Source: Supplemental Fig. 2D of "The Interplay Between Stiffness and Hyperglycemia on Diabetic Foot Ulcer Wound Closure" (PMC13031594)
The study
The authors grow adult human dermal fibroblasts on fibronectin-coated PDMS of normal (about 57 kPa) or diabetic (about 90 kPa) plantar skin stiffness, in normal (5.5 mM) or diabetic (11.1 mM) glucose. Lifting a 1 mm round PDMS mask from the confluent layer leaves a circular cell-free gap, the model wound.

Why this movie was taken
It is one of four TrackMate videos, apparently one per condition. By panel order it should be diabetic stiffness with diabetic glucose, but no label confirms this. Single panel, cropped to a circle. Grey signal is SPY595-DNA, a live nuclear stain; circles mark detected nuclei and lines their tracks, coloured by track mean speed (colour scale not shown in the frames). Fluorescence, 10x objective, every 10 min for 48 h; printed clock in hours. Time 0 follows about 2 h of equilibration after mask removal. The white bar is unlabelled; the matching figure gives 500 µm, not confirmed for this file.

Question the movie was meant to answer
How do individual fibroblasts move in and around the wound area over time, in what directions and at what speeds?

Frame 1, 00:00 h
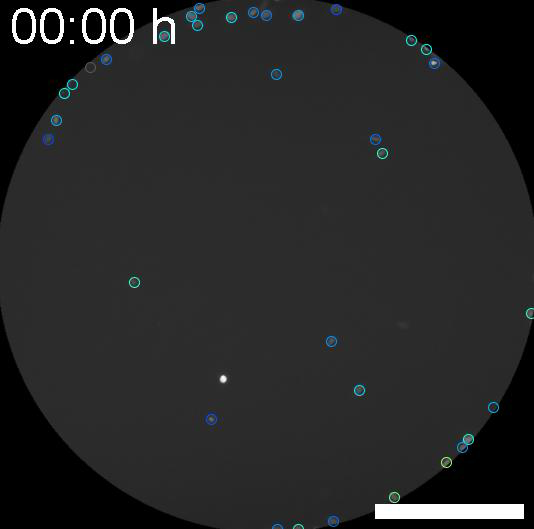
Adult dermal fibroblasts are the cells that repopulate a wound bed and rebuild its matrix. Here they border a circular gap in a confluent layer on fibronectin-coated PDMS; the layer itself lies outside the round crop, so cells appear only as they cross its edge. A fibroblast typically crawls by pushing out an actin-rich lamellipodium, gripping fibronectin through integrins and pulling its body forward with actomyosin, so substrate stiffness can alter its traction and speed. In other fibroblasts, high glucose (25 mM, above the dose here) slowed migration through oxidative stress and lost polarity [PMC3149607]. The experiment asks how these two cues shape individual paths; this is probably the stiff, high-glucose condition.

The wound is essentially open. SPY595-DNA shows most nuclei at the margin, clustered along the upper and upper-left edges with a smaller group at the lower right, and almost none at the right and lower left, so cells are unevenly placed to enter. Because only DNA is labelled, protrusions could already extend inward unseen. Seven tracked nuclei lie well inside the gap; these cells may have slipped under the mask, been left behind or entered during the 2 h equilibration. One compact, very bright, untracked object among them is possibly a dying cell with condensed chromatin, or debris. No migration is visible yet: the circles' colours encode each track's mean speed, including later frames, rather than movement at this moment.

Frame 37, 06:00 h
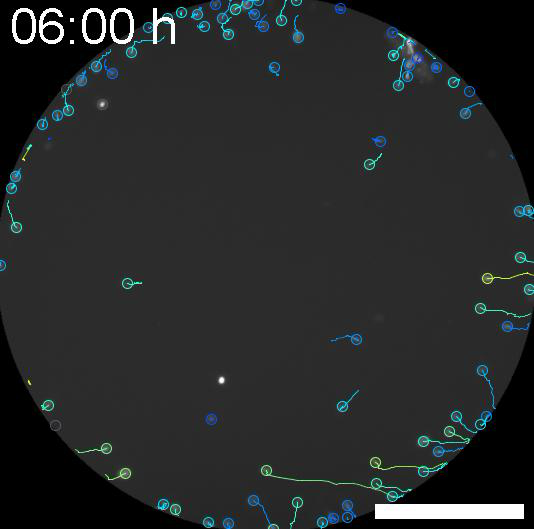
The fibroblasts have begun to invade, mostly as separate cells rather than an unbroken sheet, and the once sparse left and right margins now send in nuclei. Most arrivals remain near the rim. One nucleus from the lower-right edge has crossed about a quarter of the field's width, fastest at about 3–5 h and nearly stalled by 6 h, as expected if protrusion and polarity are intermittently reset.

Several lower-right cells travel roughly parallel but partly along the rim, and another follows the edge upward. Free space therefore does not simply steer each cell to the centre. Contact inhibition of locomotion, in which colliding fibroblasts repolarise away from each other, probably helps push cells out of the crowded margin. The isolated interior cells wander little and without a shared direction, one even outward, consistent with weak guidance away from neighbours.

The bright object hardly moves, favouring a dead cell or debris. Bright material at the upper-right rim may be a cell clump or debris; nuclei emerge beside it.

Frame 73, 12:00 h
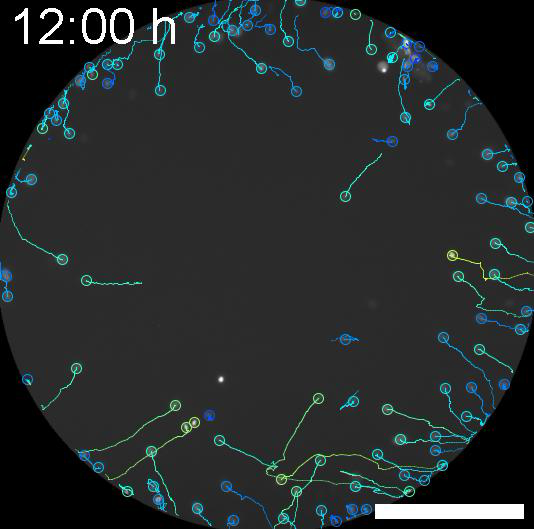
The fibroblasts now fill a broad band around the wound by crawling and dividing. The lead cell from the lower-right edge backtracked slightly from 06:00 h, its nucleus brightened around 07:00 h, and by 07:30 h two nuclei lay at that spot; their tracks have since diverged, one toward the upper right, the other toward the upper left. This best fits mitosis, so the stall I attributed to polarity resetting was probably at least partly mitotic rounding, when cells loosen their adhesions. A fast lower-left migrant gives a clearer sequence: its chromatin condensed to one very bright mass by 11:10 h, and by 12:00 h two bright nuclei lie there, new daughters. A fast right-hand migrant has brightened since 11:50 h and is probably also entering mitosis.

Several cells that had skirted the left and lower-right rim turn inward, as expected if neighbours crowding behind leave free space as the easiest place to protrude. Guidance remains weak: among interior cells, one runs steadily outward, another inward, and two lower-right ones reverse. The centre is still empty, and the stationary bright object remains most likely dead or debris.

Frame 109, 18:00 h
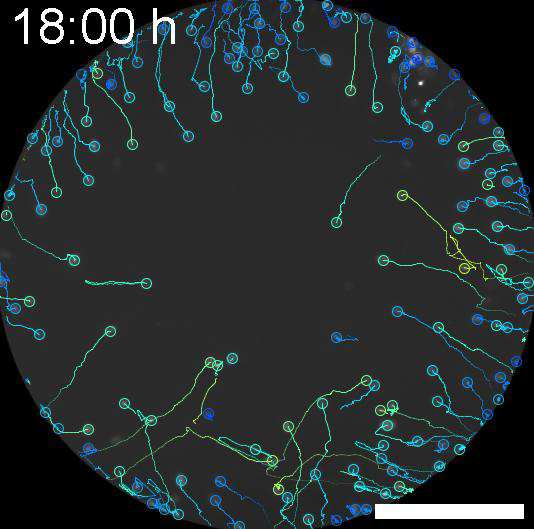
The fibroblasts keep advancing and dividing, so proliferation adds to the invading front. The lower-left daughters separated within an hour, one heading toward the centre and the other rightward. The fast right-hand migrant also split by 12:30 h. Its daughters stayed close until about 15 h, then one sped inward while the other turned back toward the rim. At the lower left another nucleus condensed at 17:00 h and became two bodies by 17:20 h, and a lower-right cell became two by about 17:40 h, so further divisions are under way.

The outward-running interior cell on the left stalled as it neared an incoming rim cell, then retraced its path while the rim cell barely advanced. This fits contact inhibition through unlabelled protrusions, though spontaneous repolarisation is possible. Along the crowded upper and right margins, tracks now run nearly parallel into the gap, yet the centre remains empty.

The bright object started to shift at about 13:10 h, while the nearest nuclei were still some cell-lengths short of it, so long unlabelled protrusions may have tugged it first. Two fibroblasts had come up to it by about 15 h. It has dimmed but persists, tracked since 14:30 h, against first one and then the other fibroblast's nucleus. This suggests loosely attached dead material moved by living cells.

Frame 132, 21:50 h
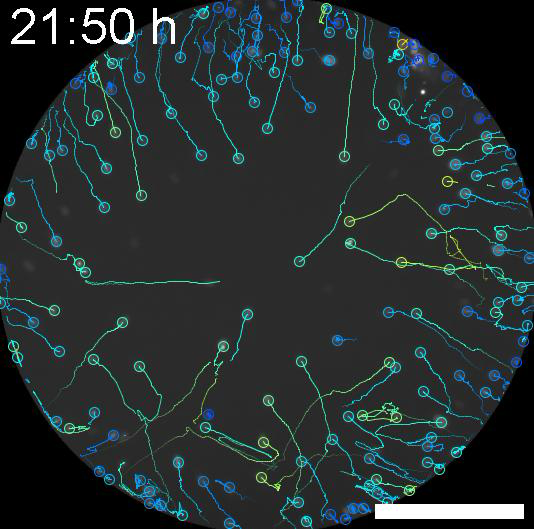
The fibroblasts are now reaching the wound's interior, with the central space narrowing as lone leaders run far ahead of the dense rim. The upper-right interior cell has almost reached the centre, a top-margin cell ran straight inward, and the former outward runner on the left continued its return before its circle dropped out, probably a missed detection. On the right, the daughter that had turned rimward reversed and sped inward along nearly the path of an earlier leader, with another cell behind. Free space ahead could explain this, as could deposited matrix, which isn't labelled.

The stalled left-hand rim cell divided: its nucleus was bright by 20:50 h and two bright bodies lay there by 21:30 h. Its stall began near 12 h, about nine hours earlier, and it had crept on again from about 17 h, so mitotic rounding is too late to explain that stall, and contact inhibition remains possible.

Proximity doesn't always repel: two lower-right neighbours travelled together, around the wound rather than toward its centre. The slow interior cell nearby remained almost stationary, so motility differs strongly between cells sharing one substrate.

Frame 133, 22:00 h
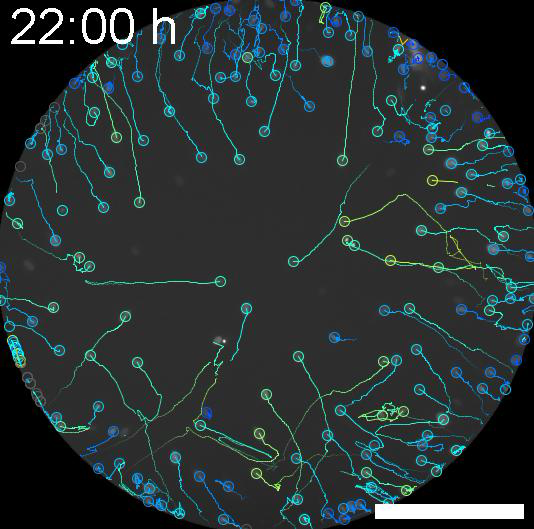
The fibroblasts are now dividing at the invasion front itself as well as near the rim. The right-hand leader, with a bright nucleus at 21:50 h, is replaced ten minutes later by two small, bright, adjacent nuclei. This fits anaphase, when condensed sister chromatids are pulled apart, and would give the sparse front two cells. Its followers kept moving inward and are closing on them. The left-hand daughters have separated slightly and their nuclei have dimmed, as expected when chromatin decondenses.

The former outward runner's circle returns exactly at its track's end, confirming a missed detection; it and the upper-right interior cell now flank the remaining central gap.

The two lower-right companions have begun to part, one turning back toward the centre, so their joint travel was brief; delayed contact repulsion is possible. Near the lower-left interior, the tracked signal that had taken over from the old bright object resolves into a compact bright dot beside a dim, hazy nucleus. It has moved inward since 18 h, so a living fibroblast is probably carrying the dead material, stuck to its surface or engulfed; fibroblasts are known to clear apoptotic cells [PMC5712531]. The stacked circles on the left rim are false detections as the whole field briefly brightens, not a burst of arrivals.

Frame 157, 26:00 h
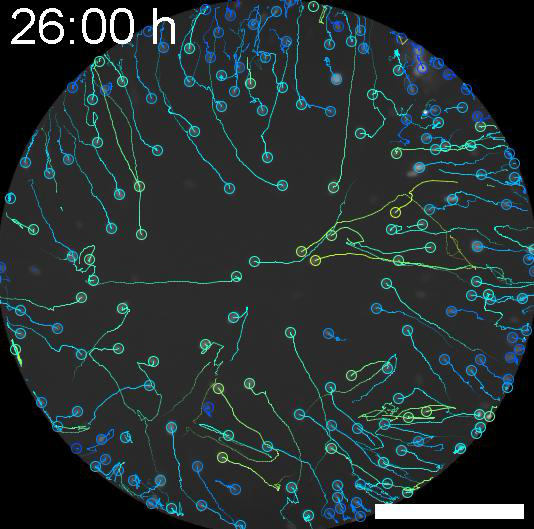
The fibroblasts are now bridging the wound at its centre. The upper-right interior cell and the former outward runner, which flanked the last gap, have closed to near-neighbour distance, so their unlabelled protrusions probably touch. Open space persists above and below them.

Division at the front doesn't simply advance it. The right-hand leader's daughters lingered together, then backtracked; one kept heading rimward while the other looped and turned inward again. Daughters must respread and repolarise, which may explain these independent headings. Meanwhile, a follower passed them to reach the leading group, and another, slow until about 23:20 h, sped up along the upper-right cell's earlier path, again compatible with free space or a deposited matrix trail. Farther rimward, a nucleus brightened by 24:00 h, became two by 24:40 h, then separated, a clear division.

Near the lower-left interior, the hazy nucleus has been tracked again since 23:00 h and crawled away intact. The bright dot lingered beside it until about 23:20 h and is no longer distinct, so it was attached dead material rather than this cell's own death or division.

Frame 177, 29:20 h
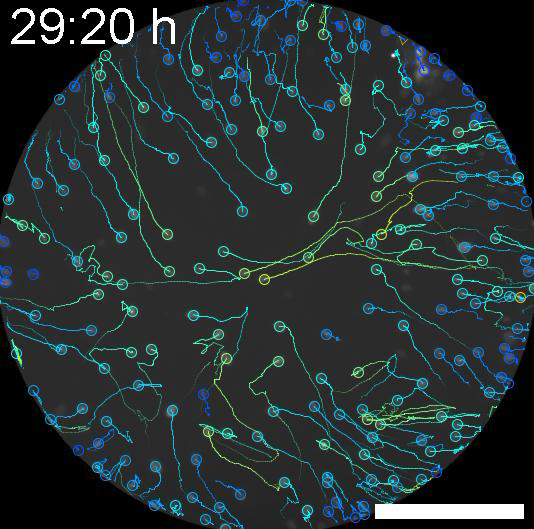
The fibroblasts have met at the wound centre, and the encounter redirects them. The former outward runner reversed after nearing the upper-right cell and is heading back to the left, while that cell pressed on past the meeting point, curving slightly upward. Contact inhibition through unlabelled protrusions fits, and it would be asymmetric, repolarising one partner only; spontaneous reversal remains possible. The two fast right-hand leaders kept going and now occupy the place where the runner turned. Below them, one cell also turned left, so opposing fronts are interleaving.

Near the top margin, a fibroblast divided in full view: its swollen nucleus condensed to a compact bright mass by 26:30 h, became two by 27:10 h, and the daughters have since stayed close. A nearby compact bright dot moved rimward for about three hours without splitting, making a dead nucleus or carried debris likelier than mitosis.

Top and left leaders keep narrowing the remaining gaps, while the slow lower-right interior cell hardly moves.

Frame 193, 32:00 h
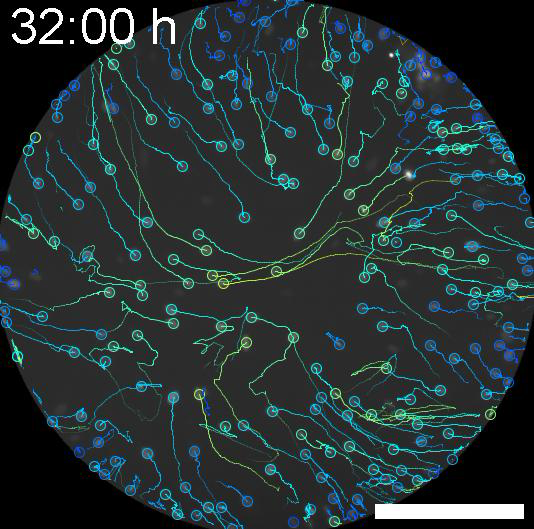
The fibroblasts' opposing fronts are now interpenetrating at the wound centre, and encounters have mixed outcomes. The two right-hand leaders slowed steadily, one almost stalling, as a left-hand cell advanced toward them, as if unlabelled protrusions were already touching. Just above, however, the upper-right cell and another oncoming cell slid closely past each other without reversing, even speeding up. Contact inhibition is therefore not obligatory here, and my contact reading of the former outward runner's turn is weaker; it continues leftward.

Two top-margin leaders converged and have stalled side by side, showing that a close pair need not be daughters. The upper and lower gaps still remain open.

The slow lower-right interior cell finally moved, drifting back to about where its track began, so it can crawl but gains little ground. In the right-hand stream, a nucleus became compact and very bright between 31:30 and 32:00 h, probably mitotic condensation, although death is possible until daughters appear.

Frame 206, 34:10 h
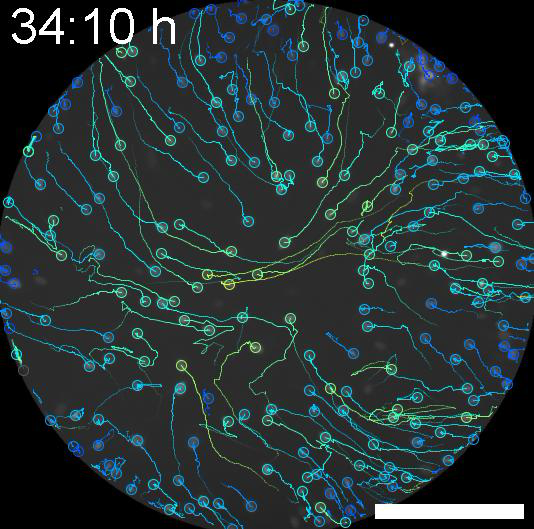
The fibroblasts are still adding cells within the right-hand stream, while their contacts at the centre slow the leaders. The nucleus that became compact and bright by 32:00 h stretched, then split into two bright bodies by 32:40 h. These dimmed as chromatin decondensed, and the daughters moved apart, one inward and one rimward, so it was mitosis, not death. Just ahead, a migrating cell gave way to two nuclei by 33:30 h, probably another division.

At the centre, one right-hand leader backed up slightly and another only crept forward, strengthening the contact reading. Yet several right-hand cells also pause beside open space to their left, so free substrate alone doesn't ensure advance. A third top-margin cell has joined the stalled pair.

The slow lower-right cell is now drifting rimward, so its low motility isn't fixed.

Another compact bright body swept in from the right rim by 33:30 h, far faster than its neighbours, then stopped. It is probably a detached dead cell or debris carried by the medium.

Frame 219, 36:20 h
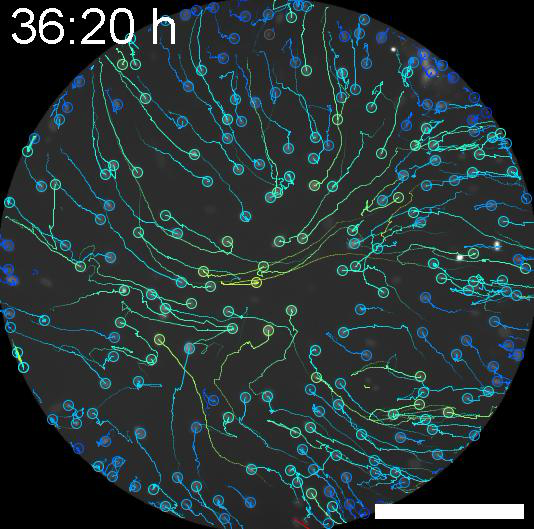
The fibroblasts at the centre are losing their shared inward heading: several retreat while others fill the space. One right-hand leader backed away until about 35:40 h, then stalled, while the left-hand cell facing it crept forward. The second leader barely moved. Three left-hand cells also turned back, one as the upper-right stream approached, but others beside them kept advancing. Contact repolarisation through unlabelled protrusions fits, though spontaneous reversals could add to it. In the upper-right stream, a fast follower slowed just behind its stalled leader, as if queued.

Two of the right-hand cells that paused beside open space have now moved into it, one mainly after 35:40 h, while a neighbour went rimward. Their pause was therefore temporary.

Near the right rim, an enlarged nucleus has collapsed by 36:20 h into a single compact, very bright body, probably chromosomes condensed for mitosis, though death can't be excluded until daughters appear. The nearby bright body is a separate object that now drifts at crawling pace, perhaps dragged by a cell. The new fastest-coded track at the lower margin is probably debris or mislinked detections.

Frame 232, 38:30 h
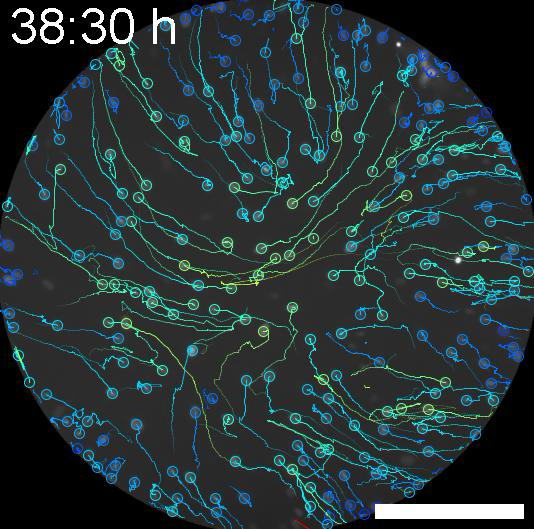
The fibroblasts are redistributing within the closing wound while division adds cells behind the leaders. The stalled top-margin group has dispersed: one cell left sideways by about 37:20 h, another moved inward to a neighbour, and a third stayed. Delayed contact repulsion through unlabelled protrusions fits, although independent repolarisation could do the same.

At the centre, the second right-hand leader stalled until about 37:20 h, then sped up leftward, while the facing left-hand cell kept advancing beside it. A nearby cell retreated toward the upper right as two followers came inward past it. Encounters therefore delay or redirect cells without permanently blocking them. The first leader's track ends amid overlapping detections, so its fate is unclear.

Near the right rim, the condensed nucleus stayed a single bright mass for about half an hour, then split into two bright bodies at 37:00 h, which moved apart and dimmed: metaphase followed by anaphase, not death. A bright left-hand nucleus became two by 36:40 h. An upper-left cell backed up, brightened and became two by 37:20 h, so its reversal accompanied mitosis rather than obvious contact. Open space persists above and right of centre.

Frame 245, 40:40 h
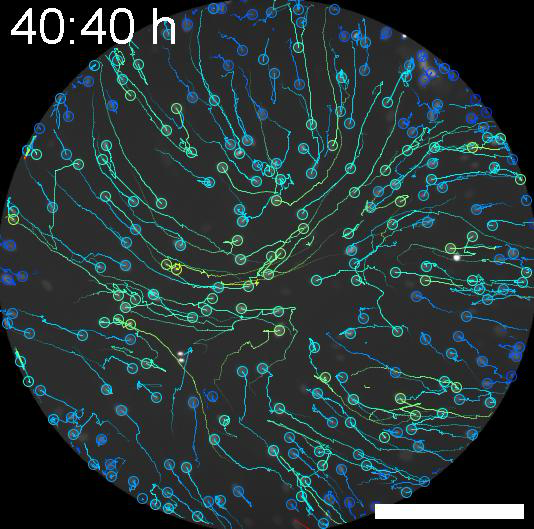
The fibroblasts are still proliferating as the wound fills, and even a running leader stops before it divides. The former second right-hand leader ran left until about 39:00 h, then held still for some 50 minutes and became two adjacent nuclei by 39:50 h. This fits mitotic rounding, when integrin adhesions are dismantled at entry to mitosis [PMC9106588]. A lower-left interior nucleus gives a clearer chromatin sequence: it condensed to a very bright mass by 40:00 h, and by 40:40 h forms two separated bright spots, consistent with anaphase. Another left-hand nucleus brightened by 40:20 h and probably also divided. Of the earlier upper-left daughters, one headed rimward while the other stayed farther in, again showing independent repolarisation.

Below the centre, a right-hand cell shot left from 38:50 h, fastest at about 39:00–39:10 h, met an advancing left-hand cell near 39:20 h, and the two slid past each other. Each kept its heading, though the right-hand cell slowed, so this encounter shows no repulsion. Right of centre, one cell edges into the open space, but several others retreat from it, so the gap persists.

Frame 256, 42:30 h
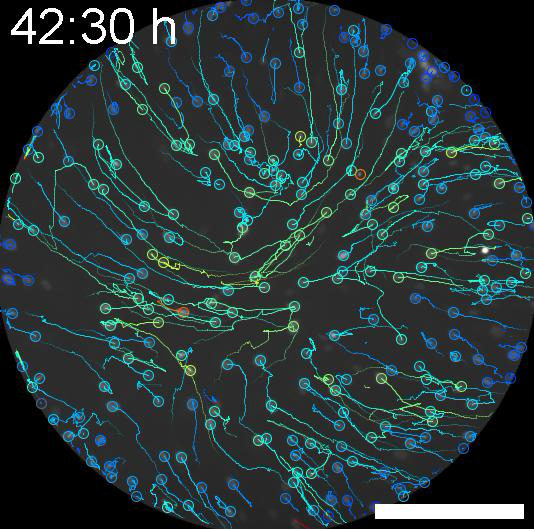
The fibroblasts are completing divisions and moving back into the remaining space. The lower-left anaphase is confirmed: its two bright bodies dimmed as chromatin decondensed and drew apart slowly, the daughters staying close. New close pairs, one left of centre by 41:00 h and another below the top margin by 41:40 h, probably reflect division too. Their fast-coded new tracks don't prove quick crawling, because in a short track the brief separation of daughters, or a linking error, can dominate mean speed.

The former second right-hand leader's presumed daughters both drift onward to the left, side by side. Sisters can therefore keep a shared heading, unlike the earlier diverging pairs.

Right of centre, cells edge in from both sides and narrow the gap, so the earlier retreat was temporary. The upper-left gap remains. Above the centre, one cell reversed to join a stationary pair, so neighbours don't always repel.

The compact bright body near the right rim moved rimward after 41:20 h without splitting, favouring dead material or debris.

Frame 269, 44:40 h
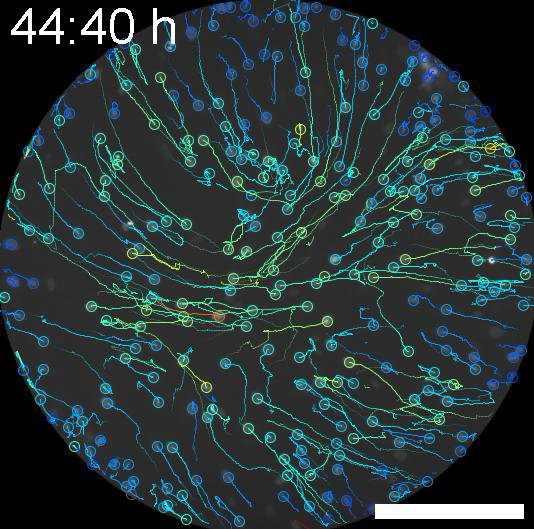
The fibroblasts are still interleaving across the last open space, and some are clearly fast crawlers. Left of centre, the fastest-coded cell moved steadily rightward throughout, so my caution about short tracks doesn't explain its speed. The caution holds below the top margin, where another fast-coded cell barely moved.

Right of centre, a left-hand cell sped up after about 43:40 h and pushed into the gap while a right-hand cell came inward past it. Opposing fronts therefore continue to overlap without stopping. The cell that had joined the stationary pair above the centre left it by 43:40 h, so that association was brief; delayed contact repulsion through unlabelled protrusions or spontaneous repolarisation could explain this.

In the left interior, a nucleus brightened from about 43:40 h and is now compact and very bright, probably mitotic condensation, although death is possible until daughters appear. The upper-left gap is narrowing from both sides but remains open.

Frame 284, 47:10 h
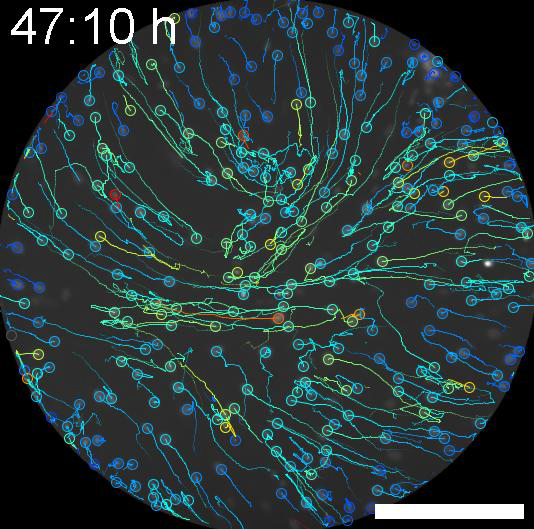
The fibroblasts are still dividing inside the last spaces, so gap filling combines crawling with proliferation. Below the centre, a left-hand cell ran rightward until 45:00 h, then almost stopped as its nucleus brightened; two nuclei lay there by 46:00 h and later drew slightly apart, a clear division preceded by about an hour's pause. Right of centre, another cell crept inward while its chromatin condensed, peaking as a compact bright mass near 46:20 h, and two adjacent nuclei replace it by 47:10 h, placing probable daughters in the gap. The left-interior bright nucleus has faded, which fits mitotic exit, but I can't assign its daughters securely.

The fastest-coded left-hand crawler continued steadily rightward, confirming sustained speed. Two leftward leaders instead reversed after crossing far to the left, possibly through unlabelled contacts or spontaneous repolarisation. At the upper-left gap, one cell advanced along its edge while two behind it backed away, so near 48 h the wound is widely repopulated but its nuclei are not evenly spaced; long cell bodies may already reach into the gap unseen.

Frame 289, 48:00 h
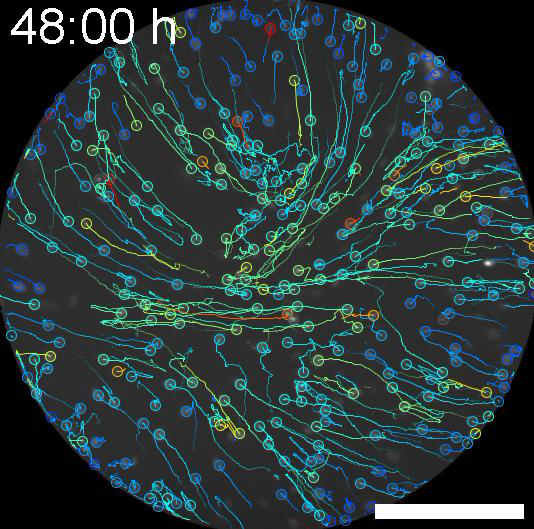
The fibroblasts end the recording still proliferating in the repopulated wound. The fastest-coded left-hand crawler slowed while its neighbours kept moving. Its nucleus became compact and bright from about 47:30 h, and by 48:00 h two bright bodies lie side by side, probably anaphase. Even a persistent runner thus seems to slow as its adhesions loosen for mitosis.

Right of centre, the presumed daughters separated: one stayed near the division site while the other moved inward, supporting the division suggested at 47:10 h. Below the centre, the earlier daughters also parted, one running rightward ahead of its sister.

At the upper-left gap, the edge cell barely moved and those behind kept backing away. No nuclei fill it, but with only DNA labelled I can't tell whether the substrate there is bare or already covered by cell bodies.

Overall, the tracks run broadly inward and then overlap, with many rim cells slower than interior ones. Crawling and division together fill the wound unevenly, but this movie alone can't isolate the effects of stiffness or glucose.

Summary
Adult dermal fibroblasts repopulate this wound by crawling as separate cells and by dividing. Known fibroblast crawling uses actin-rich protrusions, integrin grip on fibronectin and actomyosin pulling; SPY595-DNA shows only the nuclei, so these steps are inferred. At 00:00 h most nuclei line the margin, with seven inside. By 06:00 h cells are entering individually, and by 21:50 h long inward tracks run from most of the rim, with leaders well ahead. Mitosis adds cells both at the rim and at the front: one well-resolved division condensed by 32:00 h and split by 32:40 h. Opposing leaders neared each other at the centre around 26:00 h and met by 29:20 h. Afterwards some reversed or stalled, while others slid past (31–32 and 39:20 h), so contact inhibition is probably present but not obligatory. From 36:20 to 48:00 h, streams interleaved and divisions continued. By 48:00 h the wound is widely repopulated, but a nucleus-free upper-left gap remains.

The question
The movie answers partly. Direction is clear: between rim and centre, about four in five hourly steps pointed inward from 12 to 30 h, while around the centre after 24 h only about six in ten did, as cells passed, turned or reversed, leaving overlapping, opposed paths (48:00 h). Individuals vary widely: some run persistently, while one lower-right interior cell gained almost no ground by 32:00 h. From 24 to 48 h, cells near the centre moved about twice as far per hour as rim cells. Absolute speed depends on the unlabelled bar. If the crop matches the 1 mm mask, the bar is nearer 300 than 500 µm, and typical net movement is roughly 6 µm/h at the rim and 12 µm/h centrally, with the first leader near 40 µm/h over 6 h. Track mean speed also hides pauses, and short tracks, divisions and linking errors inflate some late fast codes. Effects of stiffness or glucose can't be judged from this one recording.

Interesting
1. The fibroblasts form bidirectional streams. By 48:00 h tracks lie nearly parallel across the centre, with cells travelling both ways, and followers reused leaders' paths by 21:50 h. Cell alignment or deposited matrix could guide them; the pattern is clear, the cause a guess. Image actin and fibronectin live, or decellularise after the first leaders and reseed.

2. Mitosis interrupts migration, and daughters choose different headings. Leaders stopped for about 50–60 minutes before splitting (39:00–39:50 and 45:00–46:00 h), the first had paused before splitting at 07:30 h, and daughters then often diverged, though one pair drifted together after 40:00 h. Loss of integrin adhesions at mitotic entry, known in other cells [PMC9106588], probably explains the stop. I am confident of the pauses, less so of any polarity resetting. Compare lineages carrying a polarity reporter with division-blocked cells.

3. Fibroblast nuclei leave the upper-left gap empty while neighbours back away (47:10–48:00 h). Central streaming, local adhesion differences or chance could explain it. The absence of nuclei is clear, but bare substrate isn't shown: in a companion phase-contrast video, presumably of the same condition, cell bodies nearly cover the wound by 48 h. Label membranes, map fibronectin and traction there, and check whether replicate wounds keep similar gaps.

